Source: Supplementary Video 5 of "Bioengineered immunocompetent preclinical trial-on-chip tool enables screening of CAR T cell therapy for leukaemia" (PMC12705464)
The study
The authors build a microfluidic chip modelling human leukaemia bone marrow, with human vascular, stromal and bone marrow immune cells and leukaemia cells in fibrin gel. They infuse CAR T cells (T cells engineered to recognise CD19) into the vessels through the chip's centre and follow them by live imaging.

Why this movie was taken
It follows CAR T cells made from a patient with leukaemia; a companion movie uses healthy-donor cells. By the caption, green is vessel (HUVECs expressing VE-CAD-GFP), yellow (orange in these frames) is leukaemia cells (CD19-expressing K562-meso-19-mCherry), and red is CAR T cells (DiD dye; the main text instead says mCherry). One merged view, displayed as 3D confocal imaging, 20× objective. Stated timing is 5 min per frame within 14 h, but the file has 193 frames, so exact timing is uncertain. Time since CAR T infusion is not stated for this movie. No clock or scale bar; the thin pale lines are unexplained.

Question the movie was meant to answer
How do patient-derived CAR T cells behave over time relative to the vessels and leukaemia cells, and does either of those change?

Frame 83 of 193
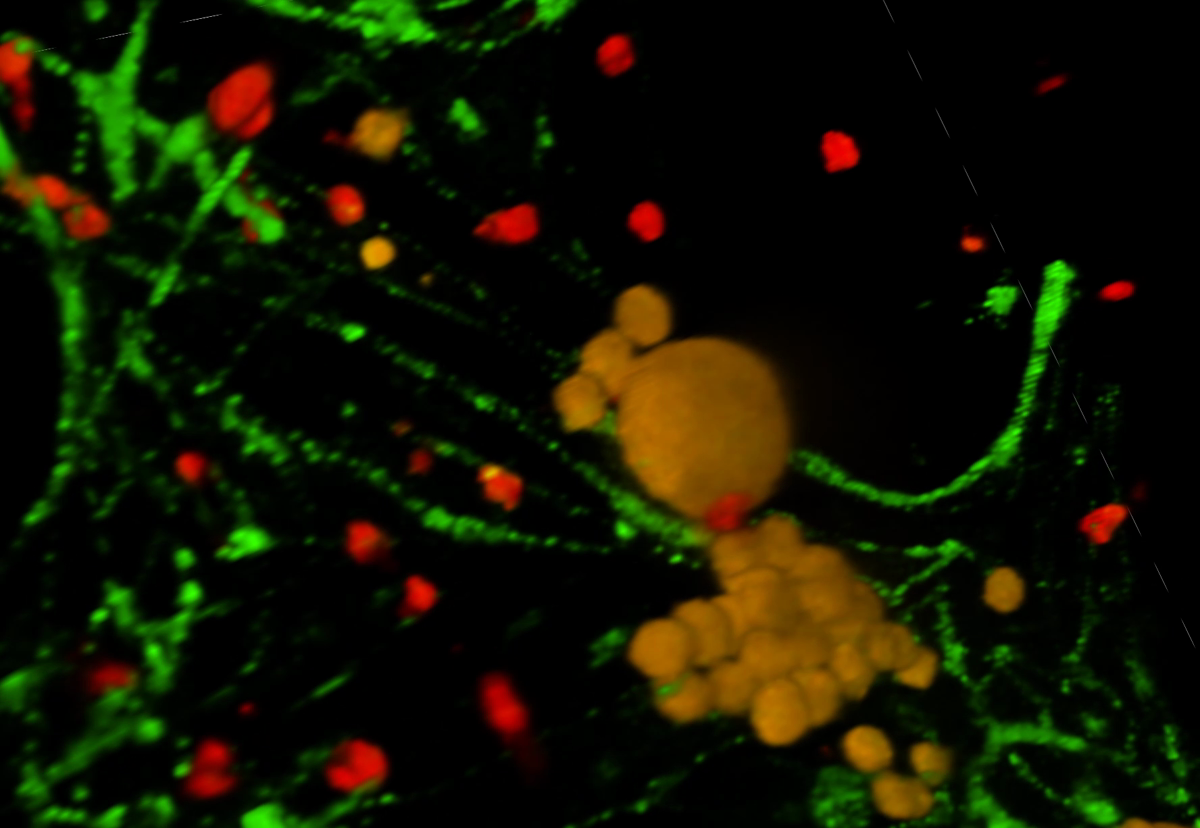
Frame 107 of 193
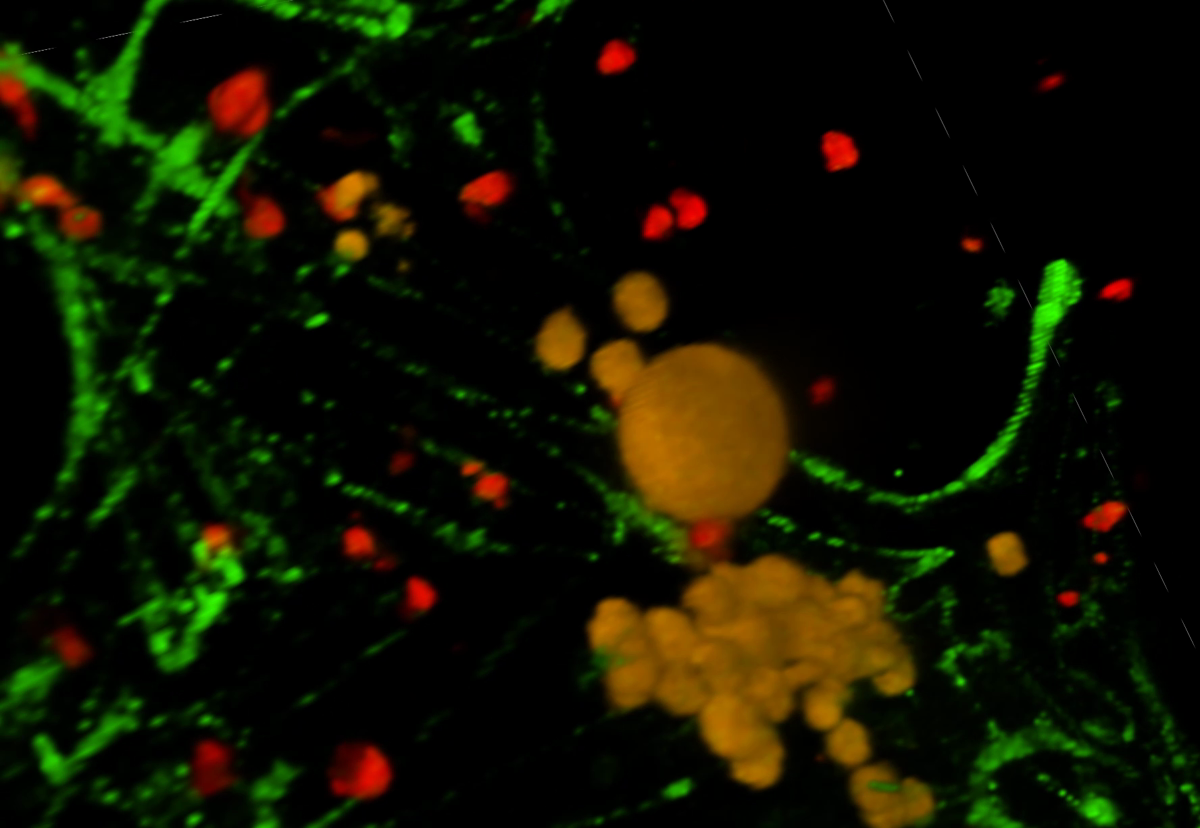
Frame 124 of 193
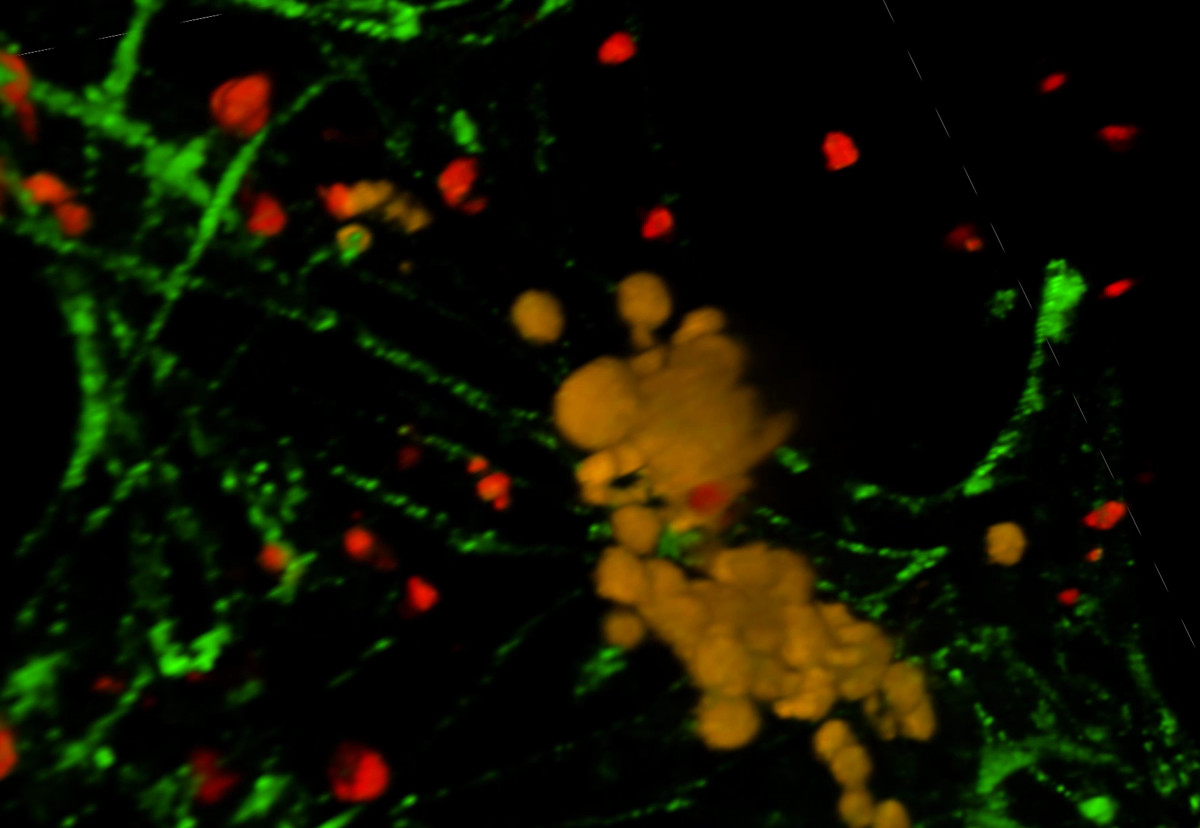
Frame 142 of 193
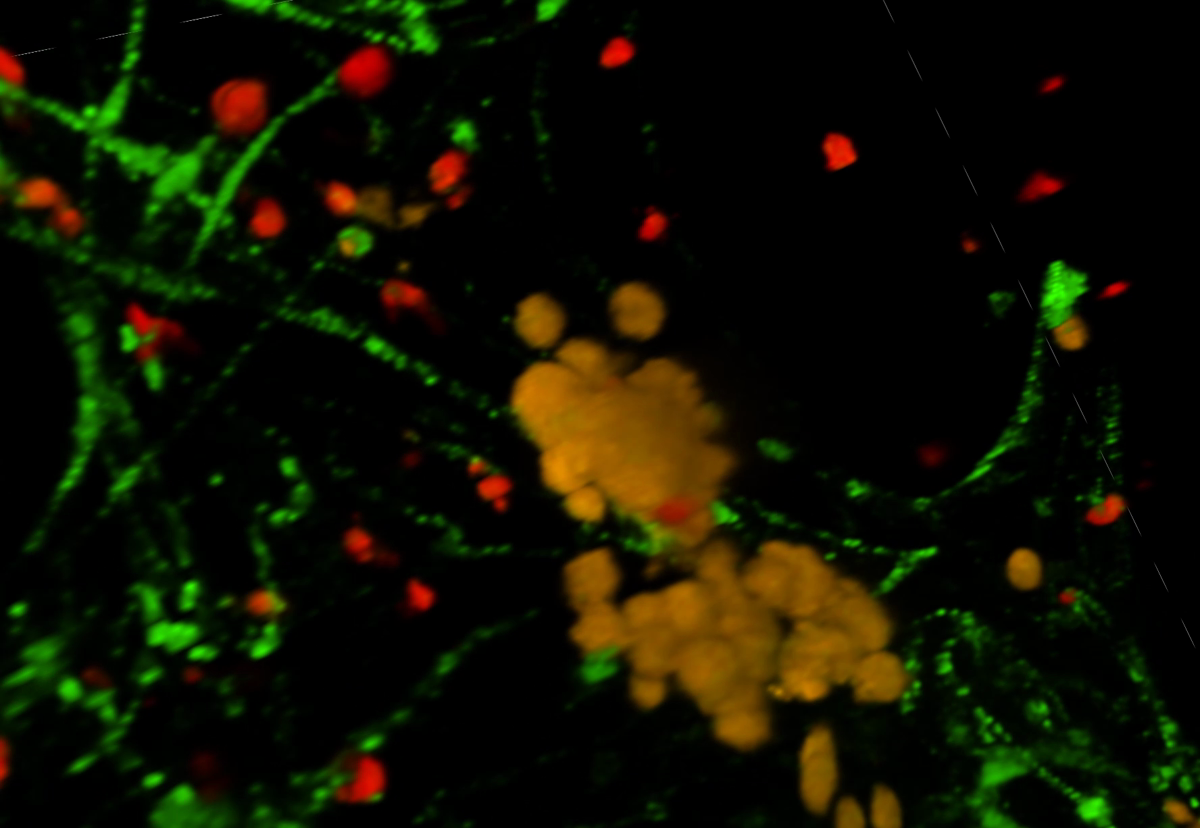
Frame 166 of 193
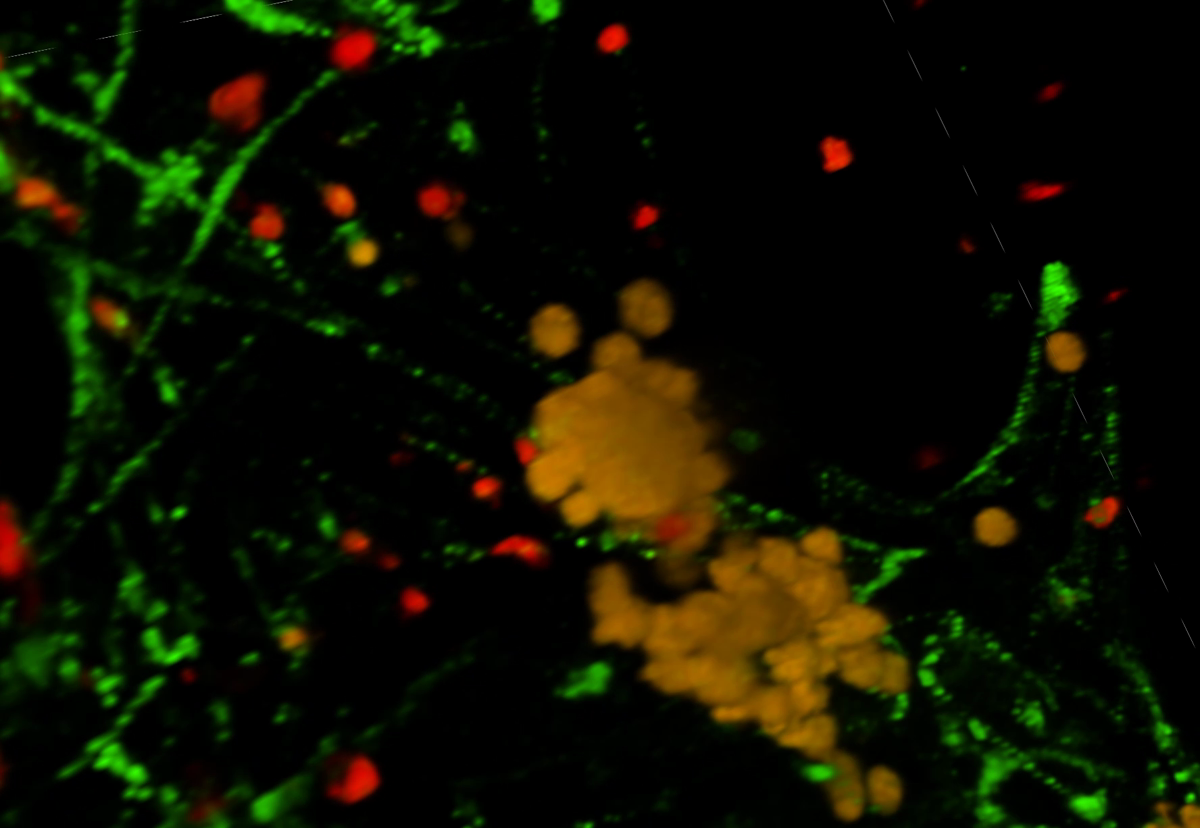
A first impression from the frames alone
Target breaks up after long contact with a thin process from a small CAR T-labelled body. The target stays whole for some 25 frames under a fine DiD process, then breaks into pieces within one frame, and its remnants fade over roughly 60 frames. This is the movie's best candidate for CAR T killing. The small body had come away from a larger one, which raises the possibility that a minor T cell or even a shed fragment delivers cytotoxic cargo. A larger CAR T cell slid over the target shortly before, so the killer is not certain.

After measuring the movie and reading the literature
Leukaemia cell breaks up beside a T-cell remnant
One leukaemia cell breaks into pieces and dims beside a faint red T-cell strand, but the strand stays put while the cell moves, and two other single leukaemia cells in the movie break up without such a strand, so nothing here shows that the strand killed it.

What cannot be tested comes first: contact in depth, a nucleus in the small body, a death reporter, and the break-up rate without CAR T cells. The cause of this death is therefore open.

The event itself is real. A lone leukaemia cell is whole at frame 100 and three-lobed at 101, with solidity falling from 0.96 to 0.80. Its pieces drift against another CAR T cell and dim out by about 154-166. No frame jump explains it.

The small red body probably came off a larger T cell. A lobe separates at 58, and a round body emerges beside the large T cell at 63-64. It is stable until 74. It then loses over half its red signal in two frames as a pale streak appears between it and the target. The streak does not follow the target: its end varies by under 2 px, the target by about 7 px, and their steps are uncorrelated. It stays when the pieces leave. A neighbouring T cell keeps its brightness to frame 101; after that bleaching may contribute, because the total red area in the field halves. The target gains no detectable red. I read the streak as a residue or trail, from one event.

Only 1 of 3 single-cell break-ups that I found had such a streak. Cell B breaks at 89 and is round by 92-93, then dims. Cell C breaks at 153-158, is round by about 160 and does not clearly dim, so it may not have died. A giant body in the healthy-donor movie also breaks abruptly, at 107-108.

Ordinary CAR T contact is the likeliest cause, at about 60%. Our target had red within 1-2 px at 54-55 and 92, and B was pressed by a T cell early on. The evidence is thin: C was near red but not measured touching, B had red close by later and beside its fragments, and a yellow cell overlapped by a T cell at 91 stayed whole to 166. Spontaneous or light-induced death stays at about 25%.

The paper's text and captions that I read say the movie shows killing, but do not describe this event. I opened Fig. 2 and Extended Data Fig. 3, where killing is shown in Reh cells without fragments; other figures stayed unopened. Delayed, additive CTL killing is already published in PMC8410835. Killing by a shed fragment is left at about 6%.

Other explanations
1. Spontaneous or light-induced death, about 25%. For: C breaks without measured red contact; the giant body in Video 4 breaks with none visible. Against: most of these had T cells in the neighbourhood. No control movie can decide.
2. Lethal hit from the small body or its process, about 7%. For: nearest lasting red neighbour for 26 frames, dye collapses as they come together. Against: no dye gain in the target, process does not follow it, 2 of 3 single-cell break-ups lack such a process.
3. Artefact of focus, z-motion or rendering, about 5%, or division, about 3%. Against: pieces persist and dim. Artefact or reversible blebbing is less excluded for B and C, which look round again by 92-93 and 159-160; B later dims, C does not clearly dim by 193, so C may not be a death.
Sub-case of the 60%: the T cell overlapping at 92, nine frames before break-up. It overlaps in one frame only.
For the process: collapse of the body, or a trail left by a T cell that slid behind the target. No red body is uncovered at 102, which favours collapse but does not exclude escape. Faint red tails also appear on moving T cells (frame 136; 156-160), which favours a trail.

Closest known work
Nearest opened: PMC8410835 (selected passages). CTLs deliver sublethal hits that add up in 3D culture, only a minority of first contacts kill, and death can be delayed, although B lymphoma hits are described as yes/no. Same: a target met more than once dies later. Differs: perforin reporters, whole CTLs, mainly melanoma targets. Left as new: only the single description of a pinched-off T-cell body that collapses beside a target and leaves a stationary streak.
PMC10837176 (opened, selected passages): CD19 CAR T cells with NALM6 in nanowells, conjugation 94-115 min, many contacts that do not kill. Differs: nanowells and Annexin V, different targets.
PMC7386628 (search result only): delayed-onset multiple-hit killing.
PMC8873490 and PMC7505973 (search results only): cytotoxic particles released by CTLs, far smaller than this body by PMC11080737's abstract, which puts them in the extracellular-vesicle size range.
PMC12401683 (search result only): apoptotic bodies and secondary necrosis.
Searches for killing by enucleated T-cell fragments and for T-cell membrane trails gave no direct match; the intravital CAR T search did not run.

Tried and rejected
Splice at 100-101: none. Dye transfer: no change in green/red ratio. Process attached to the target: steps uncorrelated. Bleaching as cause of the loss to 101: rejected by the steady neighbouring T cell; not rejected after 101. A common delay of about 45-50 frames from contact to break-up: dropped, because B had red 7 px away at 52 and 55 and C never measured touching. Backward tracking of B before about 45 and C before about 100 jumped onto the giant body and is not used. The C distances in a check include a neighbouring cell. The main-movie giant body breaking at 118-119 is not a contact-free case, since a small red cell stays on it. Checks failed.

